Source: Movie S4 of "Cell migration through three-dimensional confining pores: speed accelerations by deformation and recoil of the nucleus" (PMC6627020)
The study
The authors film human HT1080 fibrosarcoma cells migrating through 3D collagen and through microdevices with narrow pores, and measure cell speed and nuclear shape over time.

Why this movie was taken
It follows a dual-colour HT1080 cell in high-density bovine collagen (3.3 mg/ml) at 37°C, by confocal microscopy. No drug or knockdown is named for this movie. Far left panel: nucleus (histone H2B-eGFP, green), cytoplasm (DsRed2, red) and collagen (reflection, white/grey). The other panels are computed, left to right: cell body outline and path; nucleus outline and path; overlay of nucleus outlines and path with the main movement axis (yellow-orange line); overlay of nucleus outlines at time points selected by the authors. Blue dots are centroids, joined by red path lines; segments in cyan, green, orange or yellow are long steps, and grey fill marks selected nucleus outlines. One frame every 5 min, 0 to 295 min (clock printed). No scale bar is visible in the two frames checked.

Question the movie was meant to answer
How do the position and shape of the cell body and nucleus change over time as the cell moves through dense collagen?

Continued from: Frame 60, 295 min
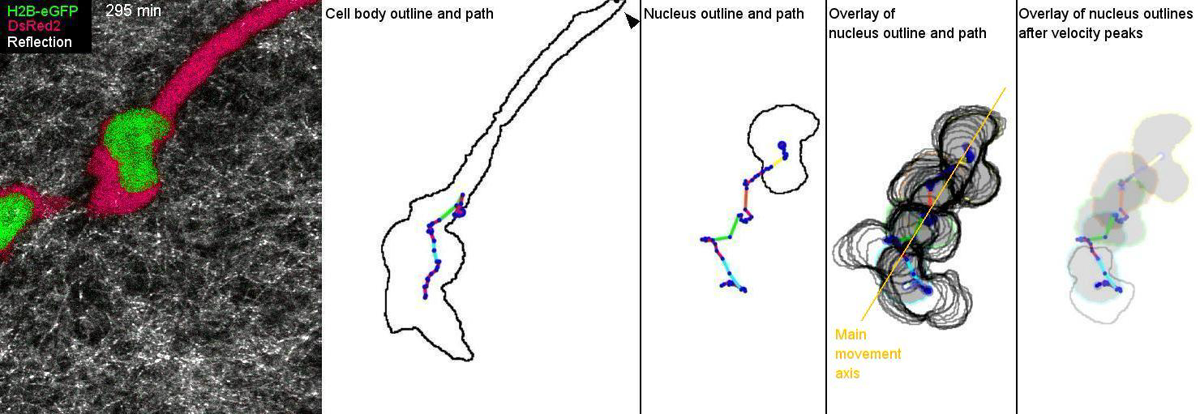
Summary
An HT1080 cell moves through dense collagen by extending cytoplasm ahead and bringing its nucleus along intermittently. From 0 to 50 min, the long DsRed2 protrusion lengthens while the nucleus bends sideways. Long nuclear steps at 55 and 60 min, more sideways than forward, bring the nucleus back across the axis and carry chromatin into a neck. A second sideways detour ends with steps at 105 and 110 min, when the rear lobe clears the narrowing and the nucleus rounds up. After a pause, the nucleus steps and rounds again at 160 min, lies crosswise at a fork by 195, transfers gradually into the protrusion by 235, and steps at 240. It then mostly stalls and reshapes, creeping forward at the end.

The rear holds during the first passage, spreads near 115 min, and retracts later in separate episodes. Collagen confinement probably stalls the nucleus, while front traction and actomyosin contraction behind it probably move it, as work on other cancer cells in narrow channels suggests [PMC11338266]. Neither force is labelled, and no pore is clearly resolved.

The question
The movie answers this partly: clearly for the nucleus in projection, less so for the cell body. The nucleus advances about two of its starting lengths, in stalls, slow transfers and four bouts of long steps (55–60, 105–110, 160 and 240 min). These six intervals, a tenth of the time, give about 55% of its forward progress; the slow transfer from 195 to 235 min gives about a fifth. Shape follows a matching cycle. The nucleus bends, turns crosswise or elongates between bouts, then shortens and rounds with each: slightly by 60 min, by about a fifth to a quarter at 110 and 160, and by about a tenth or more at 240. The movie's three largest drops in elongation fall at 110, 160 and 240 min. Rounding is incomplete, and a slower shortening near the end brings no jump. The cell body stays elongated, loses side branches and draws in its rear late. Its computed outline and path stop at 135 min, when the protrusion leaves the field. Frames at 0, 100, 110, 155, 160, 235 and 240 min show the sequence. Depth changes and causes remain unresolved.

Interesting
The nucleus rounds within the same 5 min as its jumps. It may recoil elastically once past a narrowing, or be pushed from behind; both fit. I am fairly sure of the link in this cell, not of its cause. Faster 3D imaging with a myosin reporter, with and without lamin A/C depletion, could separate these.

The rear nuclear lobe twice swings toward a side process and returns as that process disappears (55 and 105 min). Competing branches may pull on the nucleus. I am moderately sure of the association but not of the cause, since the 160 and 240 min steps lack it. Laser-severing side branches during stalls, with sham cuts as controls, would test this.

The cell's waist persists after the nucleus leaves (110–115 min), but one indentation is lost by 155. Collagen may yield or be cleaved, or a contractile cortex may relax. High-resolution 3D collagen imaging, with and without MMP inhibition, could help decide.

Rear retraction precedes the 160 min step and accompanies the 240 min step, yet continues to 280 without another. Rear contraction may help only when the nucleus is positioned to pass. This is tentative from one cell. Local optogenetic RhoA activation at the rear, during different nuclear shapes, could test it.

